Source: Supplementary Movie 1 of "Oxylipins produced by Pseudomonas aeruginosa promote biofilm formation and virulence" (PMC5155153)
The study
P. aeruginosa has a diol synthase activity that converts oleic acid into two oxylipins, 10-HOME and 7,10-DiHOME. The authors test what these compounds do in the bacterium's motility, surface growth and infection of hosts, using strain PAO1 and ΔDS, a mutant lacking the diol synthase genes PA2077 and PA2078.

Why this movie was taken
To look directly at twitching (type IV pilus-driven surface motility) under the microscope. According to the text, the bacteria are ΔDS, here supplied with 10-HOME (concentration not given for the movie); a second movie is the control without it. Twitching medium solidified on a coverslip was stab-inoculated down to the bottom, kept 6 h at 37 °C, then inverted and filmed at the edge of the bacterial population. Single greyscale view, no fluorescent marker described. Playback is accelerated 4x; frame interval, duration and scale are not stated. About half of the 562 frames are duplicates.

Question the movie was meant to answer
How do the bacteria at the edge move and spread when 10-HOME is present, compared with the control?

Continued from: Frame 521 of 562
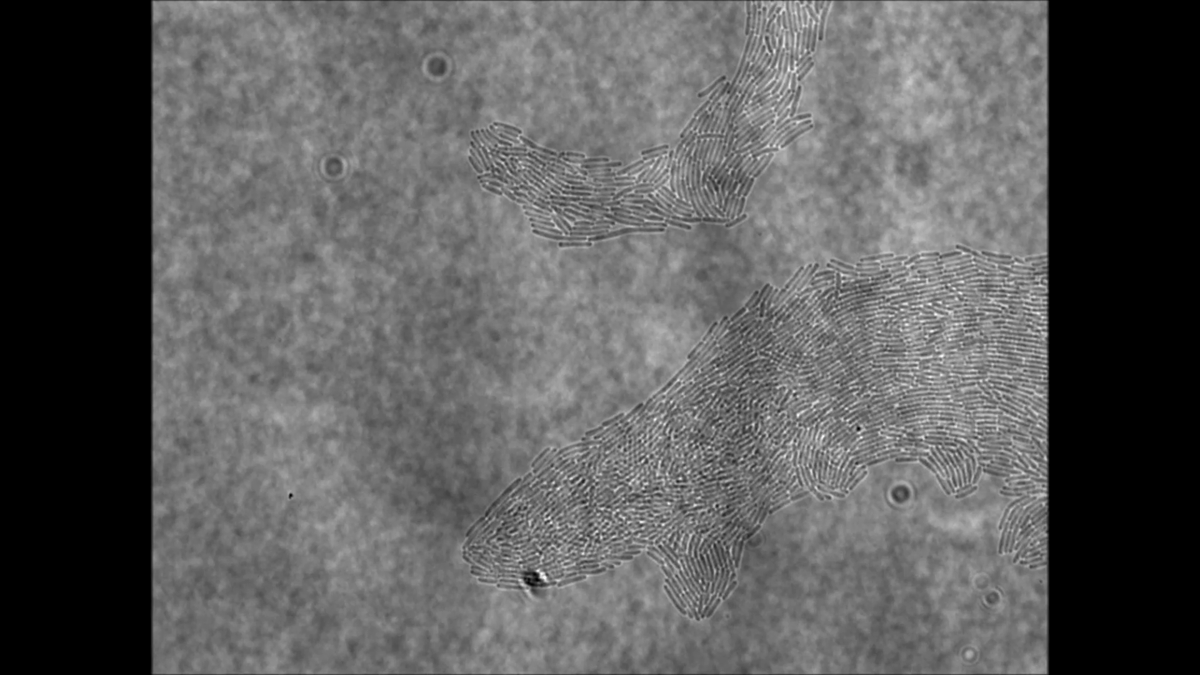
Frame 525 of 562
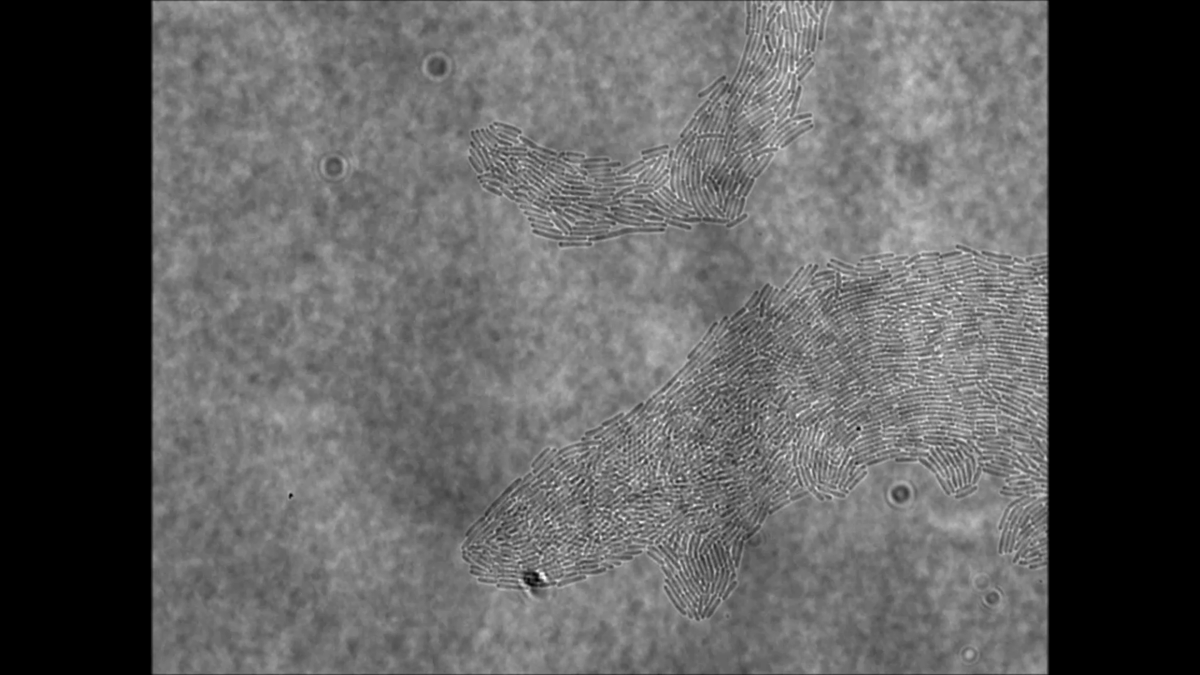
The rafts did not visibly advance or rearrange over this brief interval, which holds only two or three distinct moments. The blunt front keeps the sharper point its leading rods had just formed, the narrow tip and side bud hold their places, and no cell leaves. The advance is therefore still slow or intermittent, and the stillness does not show whether pili are pulling.

The broad raft's two flanks are organised differently. Along the inner side of the bend, several groups of rods turn outward as short palisades, whereas on the outer side most rods lie along the edge or at a shallow angle to it. Crowding on the inside of the curve may turn rods outward there, although local differences in adhesion could do the same. No palisade extends here to test this, or any effect of 10-HOME.

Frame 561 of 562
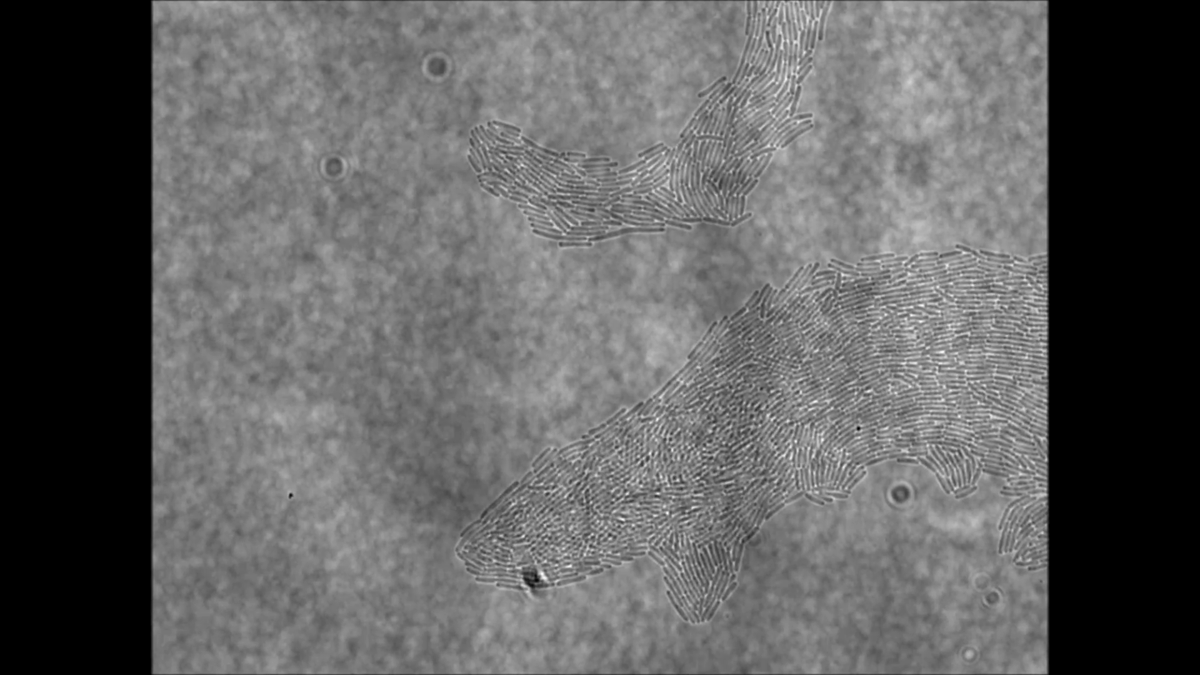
The broad raft's blunt front keeps creeping ahead: its leading rods gain slightly more than one cell width in small, gradual steps and hold their point. Just behind them, late in the interval, a smooth patch about two cell widths across appears between rod ends and lasts to the end, apparently a gap between cells. If it is one, the leaders are moving away from neighbours faster than those cells can follow. That would favour pulling by their own type IV pili at the very tip, although the gap lies beside a fixed particle at the rim and could be shelter left as cells squeeze past it. Farther back, files still stream forward and deliver cells to the front half.

The side bud extends by less than half a cell width, and the edge rod at the narrow raft's bend slides a little further outward, pole-first, still attached. The narrow tip hardly moves. To the end, spread comes from a few margins advancing unevenly, fed by one-way flow inside the raft, and no cell disperses. What 10-HOME contributes to this advance depends on the control.

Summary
The ΔDS cells spread as packed rafts fed by one-way flow from behind. In the broad raft, files just inside the outer flank streamed toward the front throughout, by about four cell lengths between frames 1 and 561. Deeper files moved less, the front half slowed, and the rods lining the outer flank were hardly carried forward. The broad front advanced by about one and a half cell lengths, tapering from frame 479. The narrow tip gained slightly more than one, over half of it by frame 313, and the side bud about one. Rods slid pole-first or pivoted without leaving; one closed a slit in the narrow raft's stem by frame 359. This fits type IV pili pulling from cell poles, with pressure from cells behind, while neighbour contacts, perhaps with matrix, hold the group; neither pili nor matrix is visible. The broad raft's visible area grew by about 12%, roughly what the inflow could supply. At ordinary playback rates the movie spans little over a minute, so growth of the visible cells would add only a few percent, though growth farther back could press cells forward. A focus change explains the bright dots around frames 400 to 420, not the flow. The frames carry no clock, so absolute speeds cannot be calculated.

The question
This movie, with its control, answers the question partly. With 10-HOME, edge cells move collectively: rafts stream and creep outward, and no solitary cell explores the bare surface. Frames 1, 161, 313, 415 and 561 show this best. In the untreated movie, with the same number of frames, three fronts advanced by about half to one cell length, and cells in leading rafts moved roughly half as far per frame as those near the treated fronts; nothing there matched the broad raft's stream. Its caption also says bacteria without 10-HOME twitched slower. The direction is therefore faster movement with 10-HOME, which agrees with later work in which this oxylipin system induced pilus-driven twitching [PMC12844534]. The untreated cells also form rafts, but in a looser network with scattered small groups and single cells behind its fronts. One field each cannot show whether 10-HOME or local density makes that difference, nor whether speed comes from more pilus activity, altered adhesion or pressure from behind. The concentration is not given. Tracks from replicate fields matched for density would be the direct comparison.

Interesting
1. The stream was fastest just inside an almost stationary outer rim. Twitching P. aeruginosa is known to cut shallow furrows in the medium that guide cells [PMC5253354]; a furrow edge holding the rim cells could explain this, but none is visible. The flow is clear, its cause a guess. Profilometry of the medium with cell tracking, and pilA and pilT mutants, would test it.

2. On the inner side of the bend, between the side bud and the capped palisade, rods turned outward and extended by more than one cell length, from the first 81 frames onward. The capped palisade stayed put throughout. The stream turning at the bend may feed such branches, while local adhesion sets which ones grow. The outgrowth is clear; the cause is a guess. Tracking rods in many bends, with and without matrix-degrading enzymes, would test it.

3. The broad front enveloped a fixed particle, and an apparent gap opened behind the leaders just before frame 561. Leaders may pull ahead by their own pili, or the obstacle may shelter the gap. I have low confidence. Fixed beads, with the same mutants, would help.

4. Rods in the front interior look short and dotted beside full-length rim rods, and a dotted patch formed in the rear swirl around frame 359 and later became aligned rods. Cells may tilt under crowding and settle again. I have moderate confidence; membrane-stained confocal stacks would decide.

